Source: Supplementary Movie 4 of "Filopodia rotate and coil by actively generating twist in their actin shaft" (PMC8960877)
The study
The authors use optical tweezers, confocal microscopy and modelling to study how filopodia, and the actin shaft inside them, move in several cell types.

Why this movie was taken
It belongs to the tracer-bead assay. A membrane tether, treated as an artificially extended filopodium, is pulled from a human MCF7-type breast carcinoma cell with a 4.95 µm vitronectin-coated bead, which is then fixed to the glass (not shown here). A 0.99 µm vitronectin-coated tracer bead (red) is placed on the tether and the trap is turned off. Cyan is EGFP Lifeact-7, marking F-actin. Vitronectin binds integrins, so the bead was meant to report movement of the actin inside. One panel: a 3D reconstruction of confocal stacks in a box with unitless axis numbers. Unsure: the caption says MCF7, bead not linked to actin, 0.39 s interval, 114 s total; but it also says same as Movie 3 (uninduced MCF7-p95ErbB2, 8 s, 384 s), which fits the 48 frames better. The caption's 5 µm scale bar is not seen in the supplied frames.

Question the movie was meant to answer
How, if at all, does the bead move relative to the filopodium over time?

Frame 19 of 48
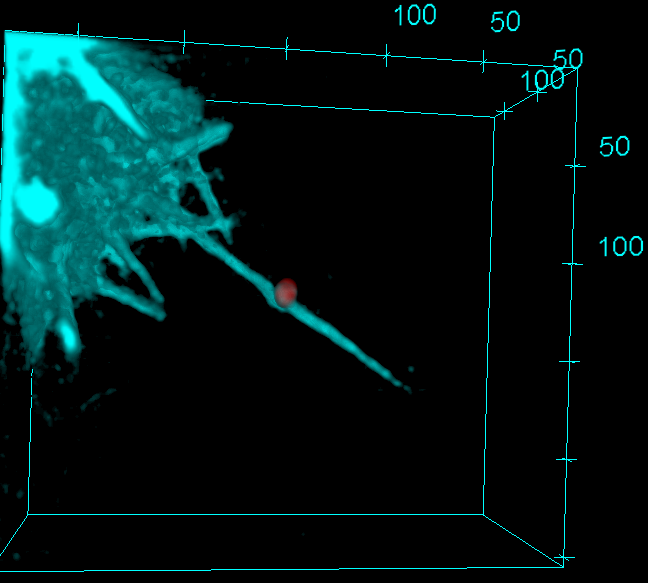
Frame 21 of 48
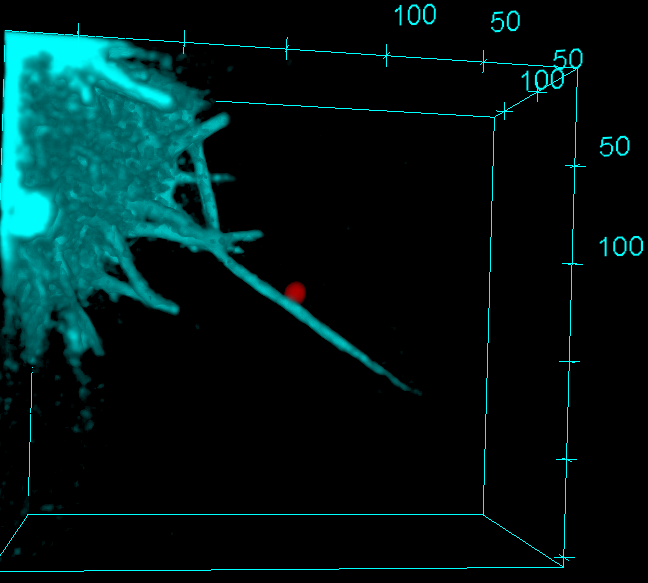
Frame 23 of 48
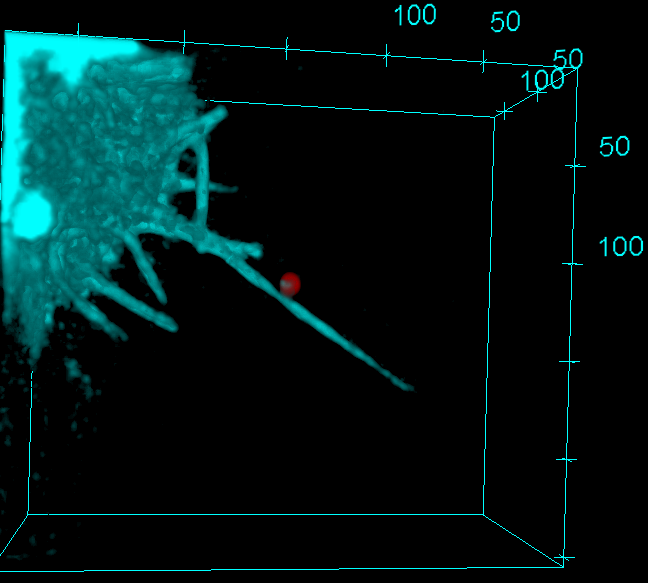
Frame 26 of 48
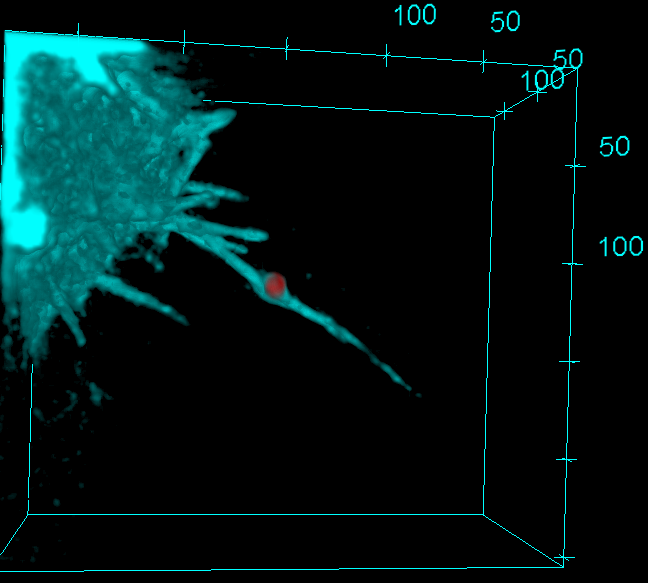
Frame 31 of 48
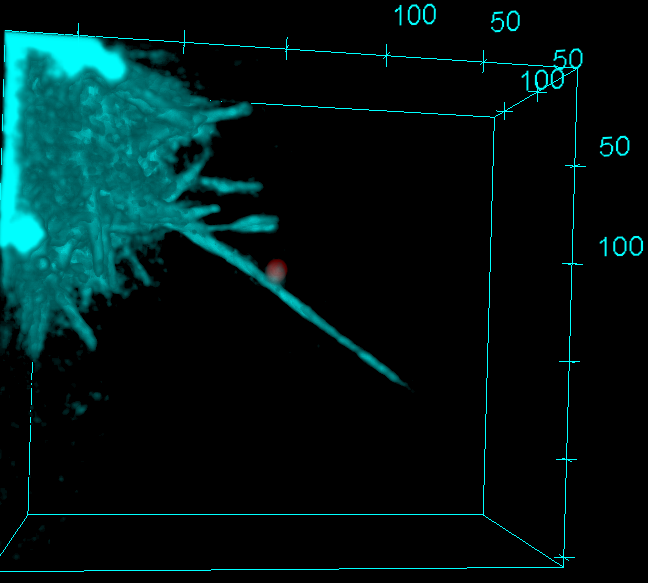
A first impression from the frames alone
The bead keeps turning while actin continuity with the tip is nearly lost. Frames: around frames 25-26 the outer Lifeact signal is fragmented and very faint, yet the bead goes from one flank across the shaft to the other (25-27) and on round to the first (29). Inference: torque need not be transmitted along an intact thick shaft from the tip. It more probably arises at the base, along the remaining shaft, or in the membrane. This helps separate tip-based twisting by assembly factors such as formins from base or shaft motors. A few filaments below Lifeact detection could still connect the two parts.

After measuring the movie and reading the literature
Bead keeps circling while outer actin briefly thins
In one recorded tether, a bead on an artificial cell protrusion kept circling without slowing while the actin about 5 µm further out faded and, for one 8-second frame, showed a visible gap; this weakens, but does not rule out, the idea that the twist comes from the tip.

A pulled tether is held at its tip by a fixed bead, and a tracer bead circles its actin shaft while creeping towards the cell. Does the circling need an unbroken shaft to the tip? The decisive tests (cutting on either side of the bead, a more sensitive actin label, faster imaging, more tethers) cannot be run here, so the origin of the torque stays untested.

The observation holds in one event in one tether. The outer Lifeact signal fades from about frame 15, is lowest in frame 25 and partly refills. Relative to mid-shaft it goes from 0.52 (frame 22) to 0.15 (25) and 0.55 (27). Only frame 25 has a complete hole, about 0.3 µm long. Cell body and mid-shaft do not dim. Movie 3 shows the hole too, but it is the same recording.

The bead does not pause. In frames 23-31 it passes upper, behind, lower, front and so on, two turns at 32 s each. None of the six steps in frames 23-29 is near-still, against 15 of 41 elsewhere. Nor is it reliably faster: local periods are shorter (p = 0.067, window chosen afterwards), but step size ranks only 7 of 42 windows. Cellward drift is unchanged.

What follows is narrower than the first reading. The gap lies about 5 µm tipward of a bead that stays on intact, cell-connected shaft. A fully cut, tip-driven shaft should stop or recoil, which was not seen; this favours a drive at the base or along the shaft. But the image is thresholded, neighbouring frames show a continuous thread, and only about half a turn passes around the hole. Seen: a thick distal shaft was not needed here. Not shown: that no distal link was needed.

The paper plots this bead (Fig. 2) and favours motors along the shaft, since myosin V and X knock-down slows tip rotation and mDia1 knock-down does not significantly. I found no mention of the gap. Another cell in Supplementary Fig. 4 circles with no visible hole. The 'not linked to actin' caption matches a different, wandering bead in the Peer Review File, which is also a useful contrast. Discontinuous, refilling actin in pulled tubes is known in axons (PMC13578904), and actin-free tethers at held filopodial tips (PMC6689027). New is only the coincidence with continued rotation, once.

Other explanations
1) Some filaments below the display threshold still carried torque from the tip (about 30%). For: frames 24 and 26 continuous, gradual fading, Lifeact at the anchor. Against: signal falls to 0.15 of mid-shaft without slowing. Not excluded. 
2) Base-driven rotation with the anchored tip as a brake, so loosening speeds it up (about 10%, a version of the best explanation). For: shortest periods near the gap. Against: p = 0.067 with post hoc window, step size rank 7 of 42, r = -0.40 in only 15 overlapping windows, 33-38 s periods already at frames 11-16 with a full shaft, and a steady 32 s per turn in frames 23-31. Not supported as a finding. 
3) Stored twist carried the bead through a short loss of drive (under 10%). Against: no recoil seen; 8 s sampling could miss one. 
4) Bead carried by membrane or diffusing (about 5%). For: caption says 'not linked to actin'. Against: that text matches Peer Review Fig. 1, where the unlinked bead wanders back and forth; here the orbit is regular and the drift cellward. Membrane flow not separately tested. 
5) Focus, bleaching or rendering artefact for the fading (under 5%). Against: flat cell body and mid-shaft, and refilling. Whether the hole is complete does depend on threshold.

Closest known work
Nearest: PMC8960877 (source, opened): same tether, rotating bead, motor-along-shaft view, formin test; no gap analysis found. 
PMC13578904 (opened, passages): actin in membrane tubes pulled from axons grows, becomes discontinuous and refills; force drops at the discontinuity; ADF/cofilin implicated, myosin V inhibition without effect on force. Same: gap and refilling in a pulled tube. Differs: axons, force rather than rotation, no side tracer bead. 
PMC6689027 (opened, passages): F-actin-free tether between filopodial core and held bead, produced also by SMIFH2. Same: lost actin link at the tip. Differs: no rotation in passages read. 
PMC9068697 (opened, passages): cofilin-rich filopodial bundles bend and break. Differs: growth cones, no rotation drive test. 
PMC5736583 (search abstract only): right-screw rotation of growth-cone filopodia. 
Leijnse 2015 and Bornschlögl 2013 were not found in the open set and not read. 
Left as new: only the coincidence, in one tether, of continued bead rotation with near-loss of the distal shaft.

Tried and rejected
Speed-up at the gap: not supported (p = 0.067 post hoc; step rank 7 of 42 and, for frames 24-27, 10 of 45; r = -0.40 with distal signal, 0.14 with bead position). Pause at the gap: none of 6 steps, where 15 of 41 others are under 4 px. Global dimming: rejected. Gap riding passively with the bead: fit of 5.5 ± 0.8 px/frame in frames 22-29 disagrees with bead drift of 1.9 ± 0.5, but contains a jump to a different minimum (391 to 376); about 3 px/frame in 25-29, too few points. Dark kymograph patches at the bead before frame 38 are trace or bead effects and were not counted as gaps.

